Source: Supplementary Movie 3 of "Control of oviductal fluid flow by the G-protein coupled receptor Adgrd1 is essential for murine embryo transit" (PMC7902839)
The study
The authors study female mice lacking Adgrd1, an adhesion G-protein coupled receptor expressed in the epithelium lining the oviduct, and ask what the receptor does in the oviduct.

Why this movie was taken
To watch fluid inside the oviduct directly, in mated females at 1.5 days post coitum. The ovary and oviduct are exposed through a surgical incision, with blood supply and innervation kept, and bathed in buffer at about 37 °C inside a warmed jacket sealed to the skin. A bevelled glass pipette injects India ink (dark tracer dye) into the lower isthmus, the part of the oviduct nearer the uterus. There is no fluorescence; this is ordinary colour video through a microscope camera. Left: Adgrd1-/-; right: Adgrd1+/+ control. The two videos are time-matched to the start of injection. Recorded at 24 frames per second; playback speed is not stated and no clock is printed. Magnification changes: scale bars are 450 µm in both panels at the start, and 300 µm (left) and 350 µm (right) at the end.

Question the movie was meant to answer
How does the injected dye move and distribute along the oviduct over time, and does this differ between the two genotypes?

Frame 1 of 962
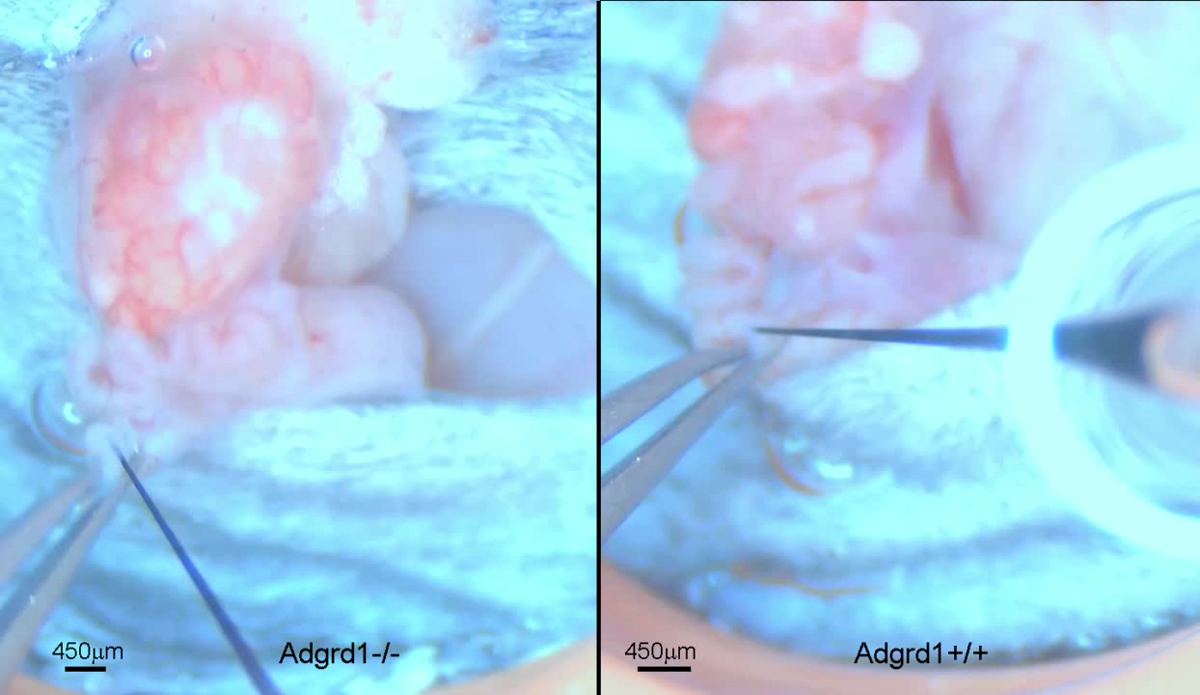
In each mouse, the oviduct is a coiled tube between ovary and uterus. Its ampulla is where eggs are fertilised, and its narrower, more muscular isthmus leads to the uterus. The lining contains ciliated and secretory cells: secretion makes the luminal fluid, cilia push along the wall, and smooth muscle squeezes and mixes the contents. From other work, mouse cilia beat mainly toward the uterus, yet bulk fluid can run the other way, from isthmus toward ovary, around ovulation and mating. Embryos therefore move under competing forces. At 1.5 days post coitum they are normally around the two-cell stage and should have left the ampulla for the isthmus. Ink placed in the lower isthmus will test whether fluid then carries material toward the ovary, and whether losing epithelial Adgrd1 changes that.

Both oviducts are still at baseline: the pale loops show no dark lumen, and the ink is confined to the pipettes, whose tips meet the forceps-held tube. The pink tissue, with vessels clear over the probable ovary in the knockout, fits a preserved blood supply. Neither cilia nor embryos can be resolved, so any later ink movement will report net transport, with injection pressure and muscle contraction as possible contributors besides fluid flow.

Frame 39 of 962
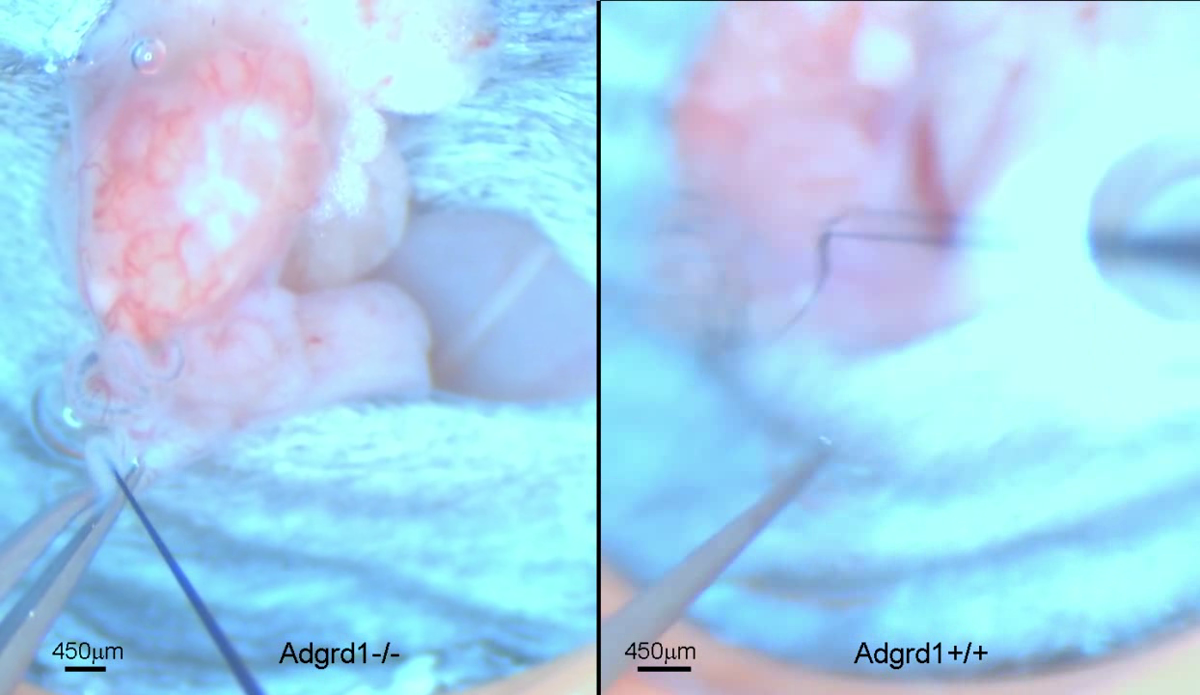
Both oviducts have now taken ink into the lumen of their isthmus loops, beyond the injection site on the ovarian side. Entry is almost simultaneous: in the control, a dark curved line appears in the nearest loop by about frame 19 and a second, parallel one by frame 25; in the knockout, the first loop darkens by frame 21 and thin curves trace several tight coils in turn by frame 39. The ink follows the folded tube as narrow lines instead of spreading over the surface, so it is mostly contained by the wall and outlines a slender channel.

This first filling is abrupt and happens while the pipettes are in place, so injection pressure probably drives much of it. It shows that the lumen is open towards the ovary, but not yet that cilia, secretion or muscle moves the fluid. The knockout ink has crossed more loops by now, but this may only reflect how each injection was delivered.

By frame 39 the control pipette is being withdrawn, trailing a thread that is probably ink leaking outside the tube. The control tissue is too blurred to compare how far ink has travelled.

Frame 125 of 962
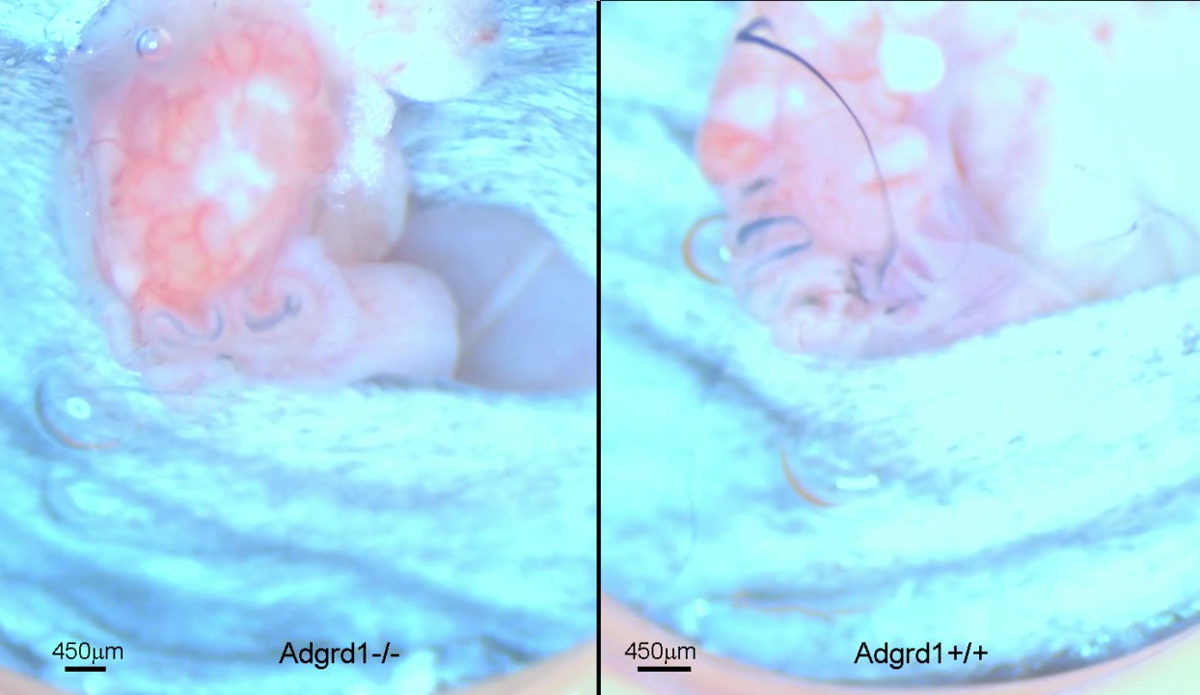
Both oviducts keep carrying ink into further loops after the pipettes are out, but the knockout does so faster and over a longer stretch. In the knockout, a streak appears by about frame 49 in a round coil beyond the tight isthmus loops, and by frames 71 to 111 it is thick, hooked and notched along one edge, as ink looks when it spreads among tall mucosal folds in a wider tube. Meanwhile the loop nearest the injection site pales from about frame 65 and has no visible ink by frame 97. Filling ahead with clearing behind fits clear fluid running toward the ovary and washing the ink along.

In the control, dark segments already mark two outer loops at frame 53, and a third short mark appears by about frame 115. Smooth muscle squeezing, relaxation of the stretched wall after injection and fluid flow could all contribute in both animals.

Ink threads also trail from the puncture in both, and the long control thread swings freely across the tissue, so it lies outside the lumen. Both genotypes move ink ovary-ward; the difference in distance may still reflect the injections.

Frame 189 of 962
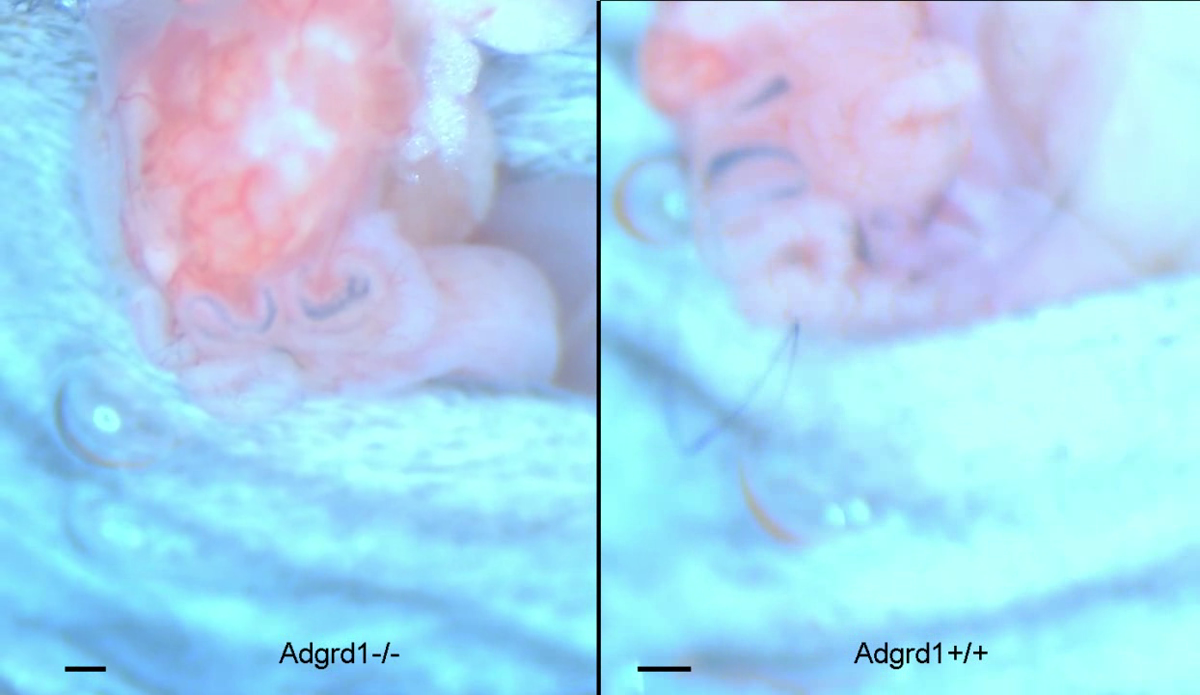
The control oviduct appears to keep shifting ink between loops, while the knockout holds its ink almost where it was. In the control, the farthest loop's short mark becomes a longer, darker wedge from about frame 146, and the lower of the two neighbouring curves grows paler by frame 189. Filling ahead with thinning behind fits a bolus still moving, probably toward the ovary, driven by fluid flow, muscle contraction or both. Loop rotation and softening focus could also contribute.

In the knockout, the same coils and the same hooked streak persist and no further loop fills. The rapid filling after injection has therefore slowed, perhaps because the stretched wall has relaxed or the next stretch resists flow.

Both views are being magnified, so larger marks alone do not mean more ink. This is a first hint of a difference between genotypes, but too brief and too dependent on injection and viewing angle to attribute to Adgrd1.

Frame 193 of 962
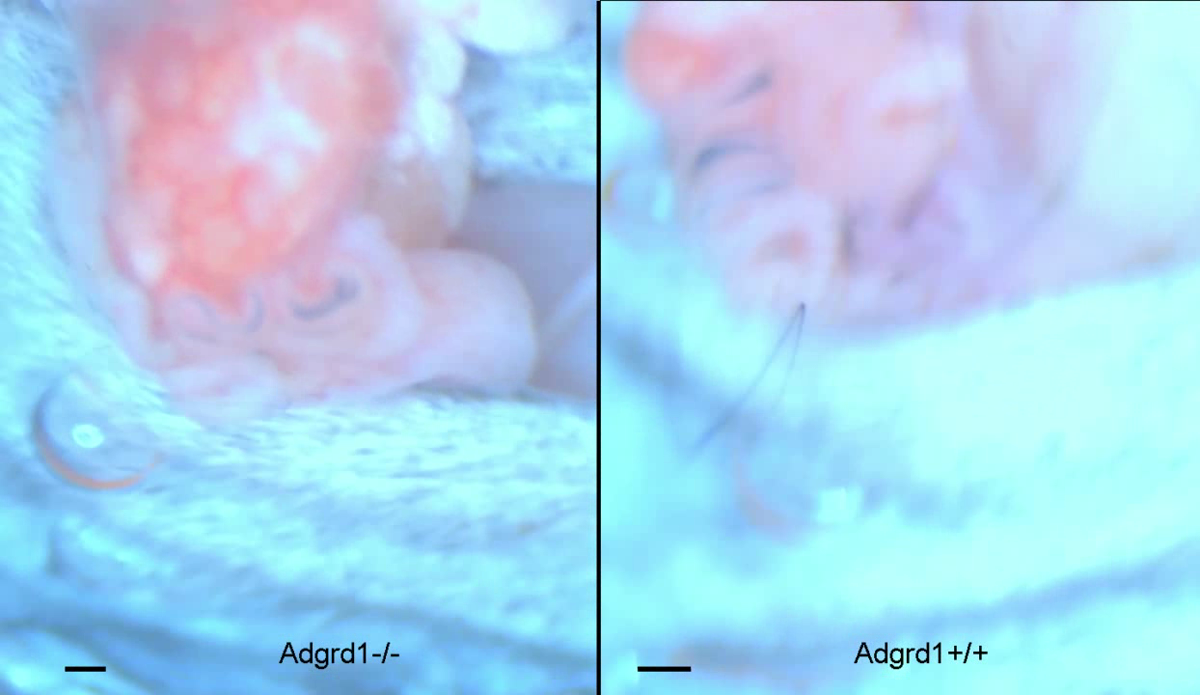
Neither oviduct visibly moves its ink over these four frames. In the knockout, the faint coils and the hooked streak stay in the same loops, and in the control the wedge and the two neighbouring curves keep their order along the tube. Each preparation shifts as a whole, ink and tissue together, so this is not transport or a contraction of one segment. The fading of the marks by frame 193 comes with loss of focus and says nothing about clearance.

The lower control curve can still be made out at frame 191, before the blur, so the paling I took as thinning behind a moving bolus is weak evidence and may have been focus or loop tilt.

The control thread is sharp while the oviduct blurs, so it lies outside the lumen at another depth. Its two fine strands meeting at a point look like a folded end of the drifting thread that has trailed since the pipette left, so leaked ink is likelier than a stray hair, though a fibre carrying ink cannot be excluded.

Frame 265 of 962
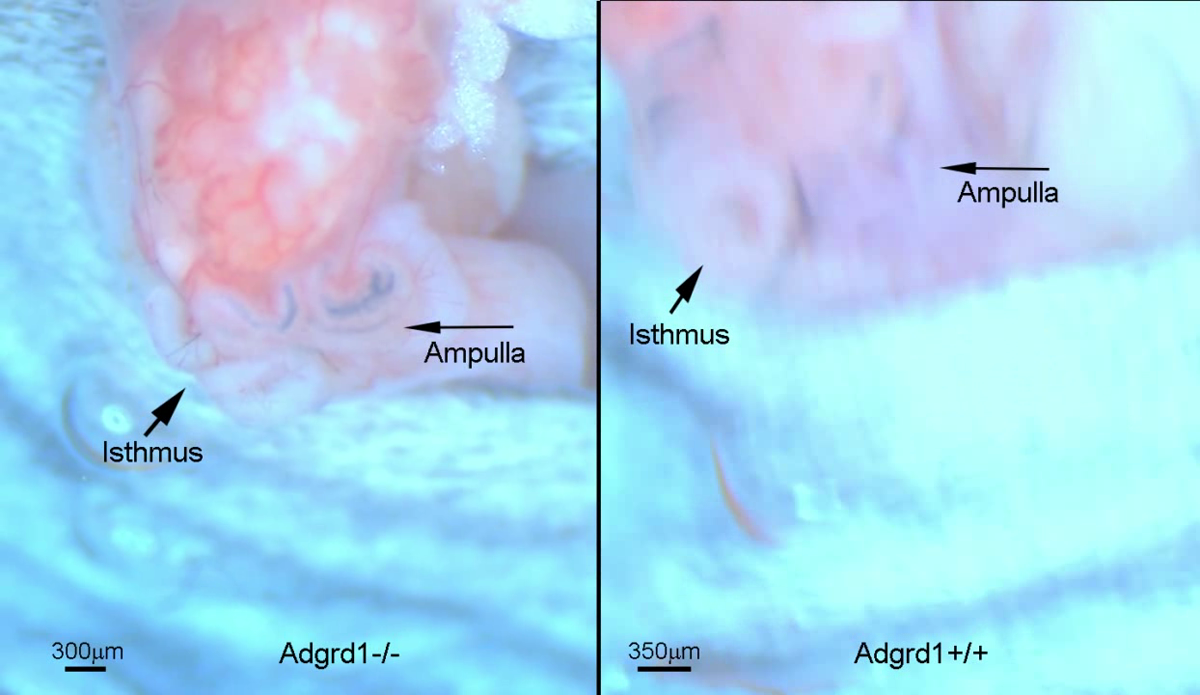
The control oviduct squeezes ink from one loop into the next, while the knockout begins to clear its isthmus. With magnification now steady, the control's wedge and two curves are dark to about frame 241. The wedge then thins to a pale trace by frames 249 to 253 as a line appears in the loop beyond, and by frame 261 that line is a solid crescent, the wedge has begun to refill and the isthmus-side curves have paled. Surface vessels stay sharp, so this is not focus. Sequential emptying and filling within about 20 frames, under a second at the nominal rate, fits circular muscle closing on one segment and pushing its ink toward the ovary, with the next load coming from the isthmus side. By frame 265 blur hides the outcome.

In the knockout, the zigzag curves nearest the isthmus fade from about frame 245 and do not refill, while nearby vessels stay clear. The hooked streak stays dark, and a faint line emerges outside it in the same round coil, which the label now identifies as the ampulla. Clearing behind and filling ahead, without visible squeezing, suggests a continuing ovary-ward flow.

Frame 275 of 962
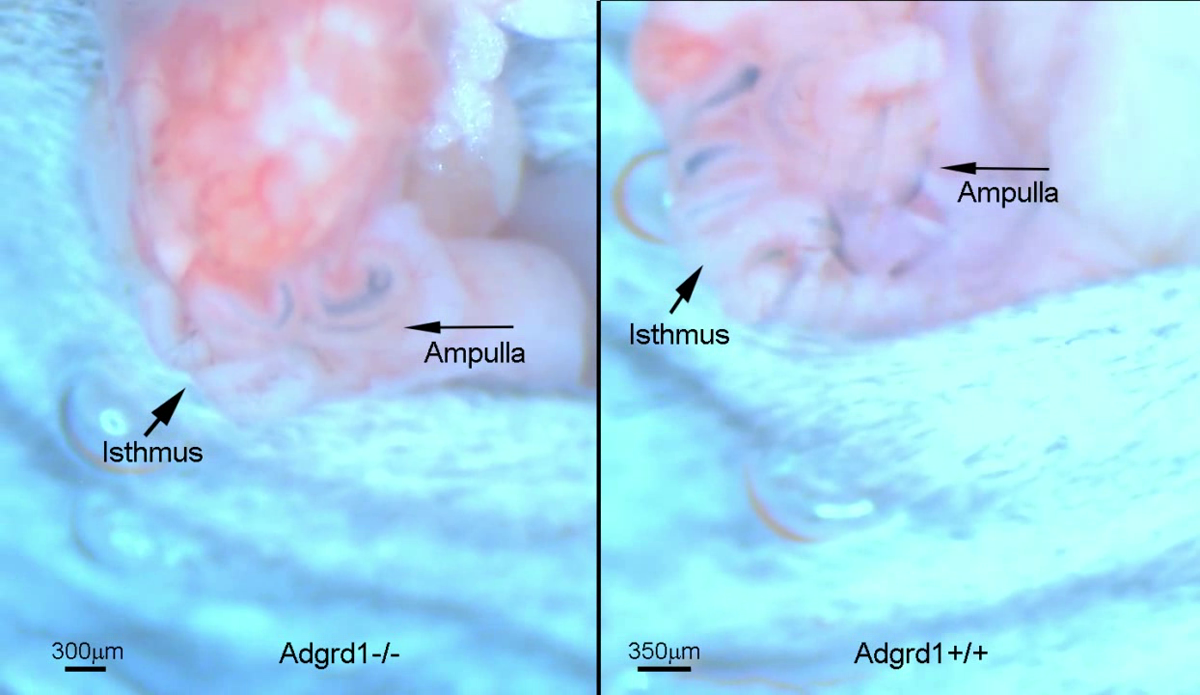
The control oviduct has moved ink out of the loop it had just filled, during a jolt that hides the transfer. The whole preparation shifts and blurs around frame 265. When it sharpens by frame 275, the crescent is no longer filled and faint lines run through the neighbouring stretch on the ampullary side, while the wedge is dark again and the curve behind it is shorter. Ink from the crescent has probably passed onward, although some may have slipped back into the wedge, which is also being reloaded from the isthmus side.

The dark patch beside the control's ampulla label was already there before this squeeze, so it is more likely a shaded fold or vessel than arrived ink.

In the knockout, the hooked streak drifts and blurs with all the tissue and then returns to the same loop, so the jolt does not push ink along the lumen. The zigzag curves near the isthmus are now almost free of ink, the short curve is still visible, and the faint line outside the hook remains. This fits slow washing of ink toward the ampulla instead of a sudden contraction.

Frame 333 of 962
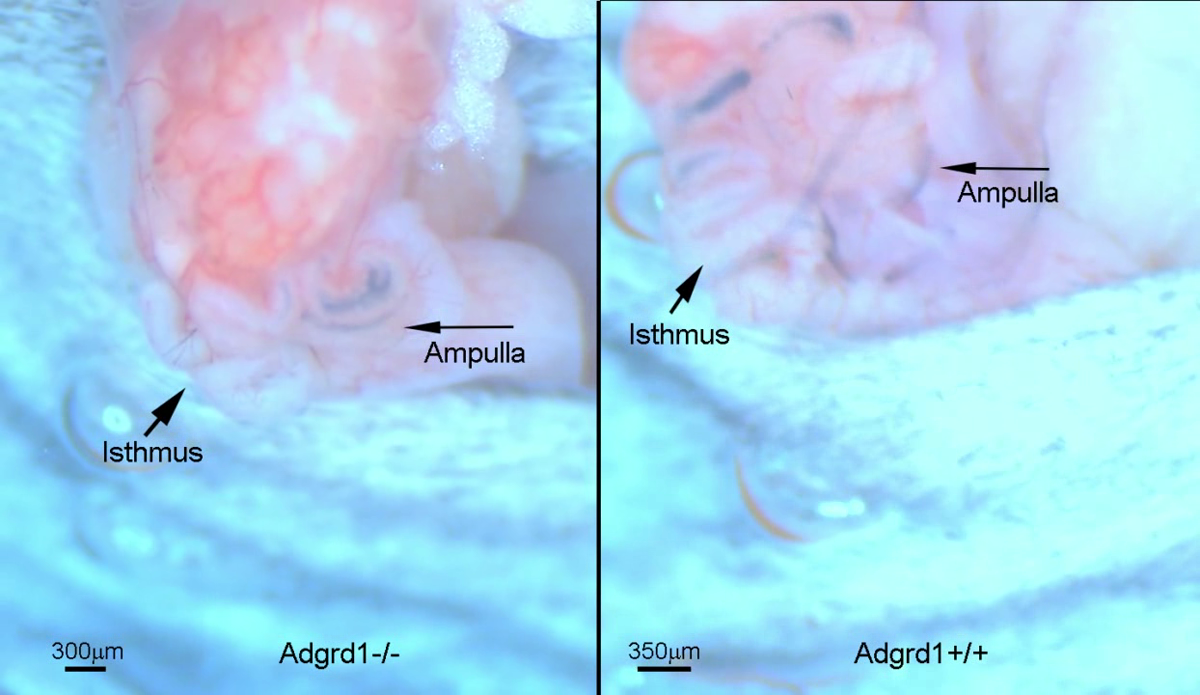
The control oviduct reloads its wedge and then drives ink into the loop beyond for a second time. From about frame 275 the wedge thickens steadily while the curve on its isthmus side pales, so ink is being transferred forward. The next loop, empty since its first filling, shows a broken line at frame 319 and a thick crescent by frames 327 to 333, darkest at its far end. Slow loading followed by rapid entry suggests circular muscle squeezing a filled segment while the next relaxes. This second filling follows the first by about 70 frames, near 3 s at the nominal rate; cilia cannot be judged.

In the knockout, the short curve on the isthmus side fades to a trace although nearby vessels sharpen, so its ink has left. At the same time the line outside the hook darkens along the ampullary coil. Ink is therefore passing beyond the hook, gradually and without any visible refilling of the isthmus, as expected if fluid keeps flowing toward the ovary. The hook's notched edge fits mucosal folds, so the ink probably already lies in the ampulla or its entrance.

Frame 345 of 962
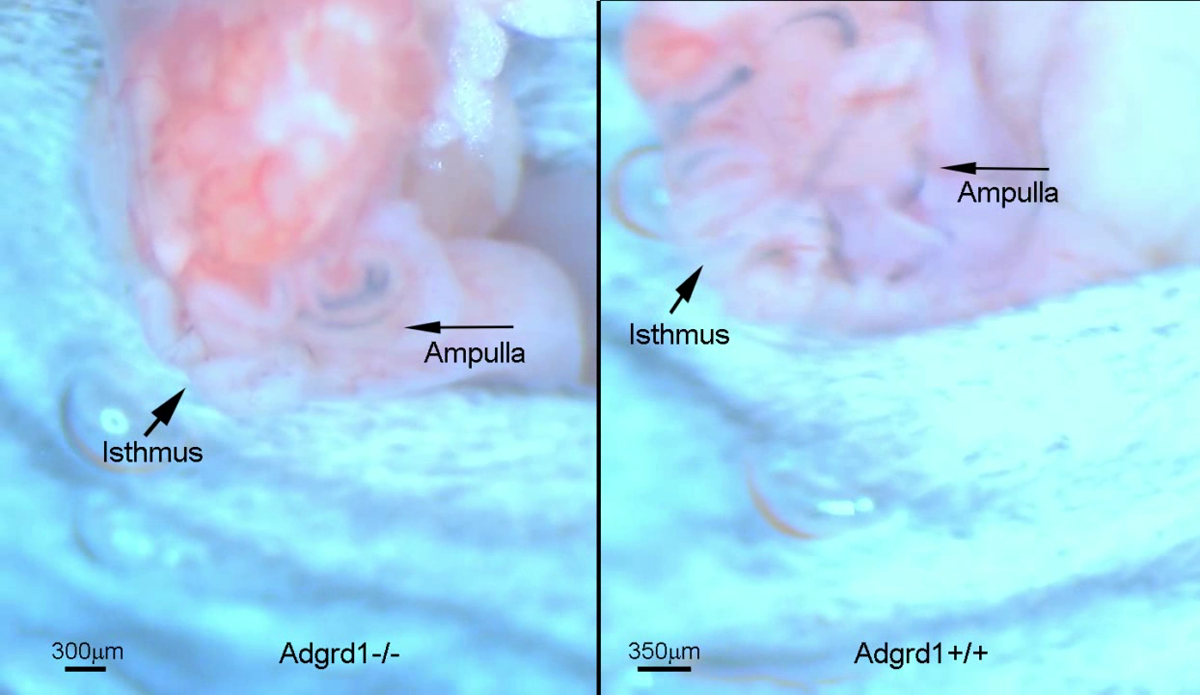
The control oviduct squeezes the loop that held the wedge and passes its ink into the crescent beyond. The broad, dark wedge of frame 333 is a thinner streak with a small dark tip when the view recovers at frame 339, and it stays slim through frame 345. The crescent becomes a thicker, continuous band over the same frames. Opposite changes in neighbouring loops fit circular muscle closing around one lumen while the next relaxes, although the transfer itself is partly hidden by a whole-tissue shift at frames 335 to 337. Nothing new clearly reaches the coil labelled as ampulla.

In the knockout, the hooked streak shifts and blurs with its surroundings, then returns to the same place in the ampullary coil, and the darker line outside it returns too. The short isthmus-side curve is now barely visible, so the knockout isthmus in view holds almost no ink. The movement of the whole tissue, possibly a breath, does not itself push ink onward; the clearing has been gradual and continued between such jolts.

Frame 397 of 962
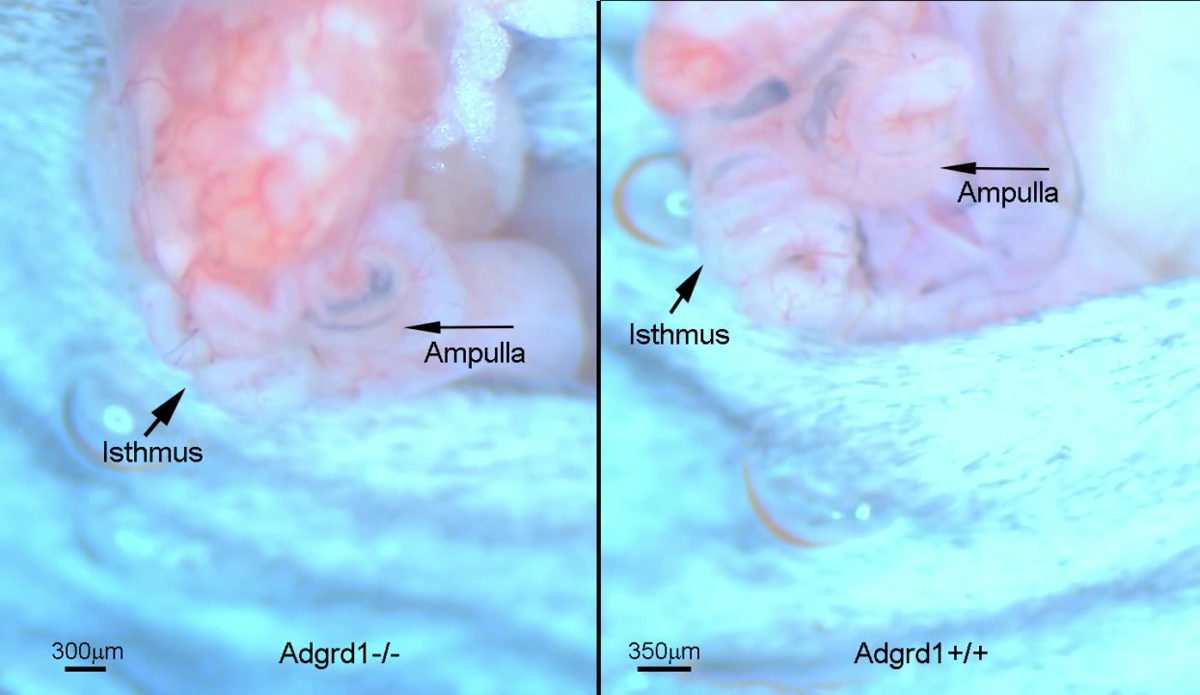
The control oviduct carries ink from the crescent into a broader stretch of lumen bordering the coil labelled as ampulla. Ink first appears there as small broken marks at about frame 359, and from frames 371 to 381 a wide, mottled band forms as the crescent shrinks. Ink spreading around mucosal folds in a wider tube would look like this, so the band is probably at the entrance to the ampulla. The adjoining coil turns slightly as the band appears, but the matching loss from the crescent favours transfer by contraction. The wedge meanwhile thickens again although the isthmus curves behind it are nearly empty, so some ink may have been pushed back into it.

In the knockout, the line outside the hook is now distinct along the ampullary coil while the hook's body becomes thinner and paler, leaving its compact end darkest. Ink is thus still being redistributed within the coil, from the hook to the next stretch, and the isthmus behind it stays clear. No squeezing and refilling like the control's is visible, so slow fluid flow is a likelier driver, though a small rotation could change the hook's apparent thickness.

